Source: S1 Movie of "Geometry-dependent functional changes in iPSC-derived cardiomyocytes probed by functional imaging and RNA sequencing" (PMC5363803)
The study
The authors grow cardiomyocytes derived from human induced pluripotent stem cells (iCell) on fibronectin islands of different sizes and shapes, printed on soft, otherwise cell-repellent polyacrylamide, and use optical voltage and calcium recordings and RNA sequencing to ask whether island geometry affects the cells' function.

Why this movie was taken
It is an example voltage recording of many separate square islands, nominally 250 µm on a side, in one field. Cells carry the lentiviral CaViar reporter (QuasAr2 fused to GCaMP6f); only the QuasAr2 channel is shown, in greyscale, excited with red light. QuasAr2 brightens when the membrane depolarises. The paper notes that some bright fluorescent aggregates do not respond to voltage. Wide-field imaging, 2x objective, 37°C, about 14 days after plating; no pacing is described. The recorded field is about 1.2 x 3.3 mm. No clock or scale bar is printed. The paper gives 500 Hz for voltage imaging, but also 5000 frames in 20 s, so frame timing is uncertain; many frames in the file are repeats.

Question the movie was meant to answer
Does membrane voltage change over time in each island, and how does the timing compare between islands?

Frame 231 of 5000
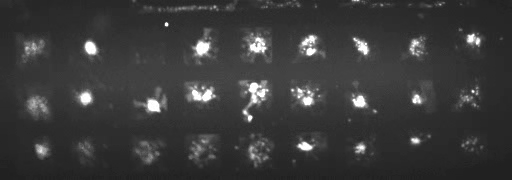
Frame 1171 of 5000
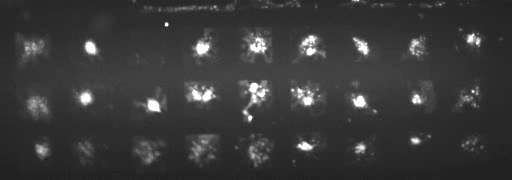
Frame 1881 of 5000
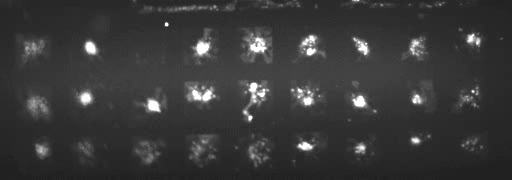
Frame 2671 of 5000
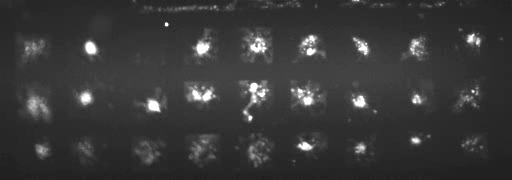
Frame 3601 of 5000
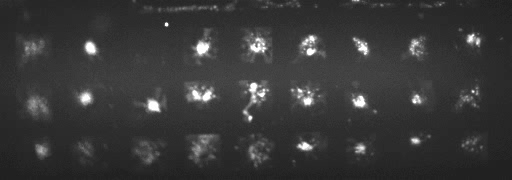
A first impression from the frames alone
One island speeds up, fades and loses its rhythm while its neighbours keep beating. Notes 7-10 record the cycle shortening from about 146 to 116, 100 and then 90 frames. The swings fall to little over half their early size by about frame 3600, and no clear rhythm remains after about 4400. The bottom-row fifth's swings stay nearly unchanged, so uniform bleaching does not explain the loss. Inference: three mechanisms predict different patterns. Incomplete channel recovery or Ca2+ overload would shrink every cell's swing together. Loss of gap-junction coupling would leave full-size local swings out of phase. A small re-entrant circuit would show activation rotating around the layer; at 0.18-0.36 s per 90-frame cycle this needs very slow conduction around a roughly 1 mm perimeter, so it is speculative. The notes also report no regular calcium transients in this island in companion movie S2.

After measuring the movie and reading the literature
One heart-cell island speeds up, then stops
One of 26 islands of beating human stem-cell-derived heart cells beat faster and faster with shorter, smaller voltage swings until they almost vanished, and it was the only one of the 26 with no calcium beats in the calcium movie that the Methods say was recorded straight afterwards.

Two limits come first. The cause is untested, because there is no low-light, dark-recovery or raw-data control. And my own stricter test went against a claim I first favoured, that the silent island holds raised calcium.

What is seen is one event in one of 26 cell-bearing islands. In the bottom-row third island the beat interval shortens from about 150 to 80-100 frames, the action potentials narrow from about 48 to 28 frames at half height, and they shrink from 3.6 to about 1 grey level or less. It keeps 28% of its swing over the last fifth; the other 25 keep 84-116%. It bleaches ordinarily and does not move. 'No rhythm after 4400' is slightly too strong: a faint 80-frame rhythm remains, lost in noise by about 4600.

The first reader named three mechanisms. Uncoupled cells should show large local beats out of step, and a rotating wave should show a full ring of phases. Blocks with usable signal instead shrink together and in step, as expected of a change shared by all cells. Dim blocks are noisy, and anything finer than about 50 um is untested. Fast beating alone is a poor explanation, since other fast or accelerating islands keep their swings, but none reaches this island's final rate.

The companion movie shows the same field, recorded immediately afterwards according to the Methods. There 25 of 26 islands show strong calcium beats; this island looks like the near-empty site. Whether its calcium is high is unclear. An uneven comparison suggested nearly twofold; comparing resting level with resting level, it ranks third of 26, behind two islands that beat. The voltage trough rose only slightly. Calcium overload, small depolarisation and loss of inward current therefore all remain possible.

The trigger is inference. Six of 25 other islands sped up by 12-28%, most changed little and two slowed. Light or heat may contribute, but only one island failed, and it may have been failing already.

The paper does not report it. Fig 2 and S4 Fig plot steady islands from this field; S6 Fig pools amplitudes without time; the legends say all islands beat. The nearest paper I opened reports faster, shorter, smaller and then absent action potentials in drug-treated hiPSC cardiomyocytes. What remains new is a single undrugged, synchronised instance beside 25 steady neighbours. It is real, of a known kind, and mainly a caution about legends and island selection.

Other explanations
1. Bleaching, focus, drift or compression: about 3%. Against: ordinary trough bleaching and fixed image; weak-swing islands R3C7 (1.91 -> 1.92) and R3C8 (1.48 -> 1.58) keep theirs; interval and width also change. For: compression hides the very end.
2. Loss of cell-to-cell coupling: about 4%. Predicts large local swings out of step; the resolved blocks shrink in step. For: lower coherence in dim late blocks, probably noise. Below about 50 um it is untested.
3. Re-entry around the island: about 3%. Predicts a 360-degree phase spread; none in usable blocks. Activation times were not mapped at full frame rate.
4. Ordinary rate-dependent shortening alone: about 10%. For: width and swing fall with rate. Against: R1C2 sped up 27% but kept 0.86 of its swing, and R1C4, R1C5 and R1C7, at 153-175 frames, kept 0.84-0.93. No other island reaches 90-100 frames, so the fastest range has no control.
5. Laser heating alone: about 10%. For: modest speed-up in 6 of 25 others. Against: arrest in only 1 of 26.
6. Other or unresolved: about 5%.
Within the main explanation, calcium overload and simple loss of inward current are about equally open; a check removed most of the support for overload.

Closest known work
PMC5215924 (passages opened), nearest: hiPSC-CM given aconitine or nifedipine. Same: rate rises, action potentials shorten, then are abolished; aconitine also lowers their amplitude, shifts diastolic potential positive and abolishes calcium transients. Differs: drugs over minutes, single-cell patch clamp, delayed after-depolarisations and irregular activity before arrest. Left as new: an undrugged, synchronised island doing this within one 20 s recording beside 25 that do not.
PMC10098744 (search opening only): warming speeds hiPSC-CM beating; bears on heating.
PMC9332902 (passages opened): says organic dyes can be phototoxic to hiPSC-CM; no run-down seen in the passages.
PMC8446431 (passages opened): multiwell voltage imaging; none seen.
PMC5378799 (search opening only): protein photosensitisers, background.
PMC5363803: the source.

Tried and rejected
Block phase for uncoupling and rotation: not found in usable blocks. Bleaching prediction: strong depolarisation not shown. Hidden calcium beats in S2: no rhythm shared across blocks, none in the whole island; slow 1.9 Hz power in edge block 160,128 (in a check's frequency scale, which assumes 200 Hz) is unexplained and its source untested. Raised calcium: ranked highest of 26 in the first ratio, looked like 1.86x in a check, but like-for-like is z 1.54, rank 3 of 26; withdrawn as evidence of arrest with high calcium. S3 first run ran out of memory, redone coarsely: late/early motion ratios 0.61-1.45, too coarse to test single islands. Nine keyword searches found no light-linked acceleration and arrest of hiPSC-CM islands; that is not proof of absence.

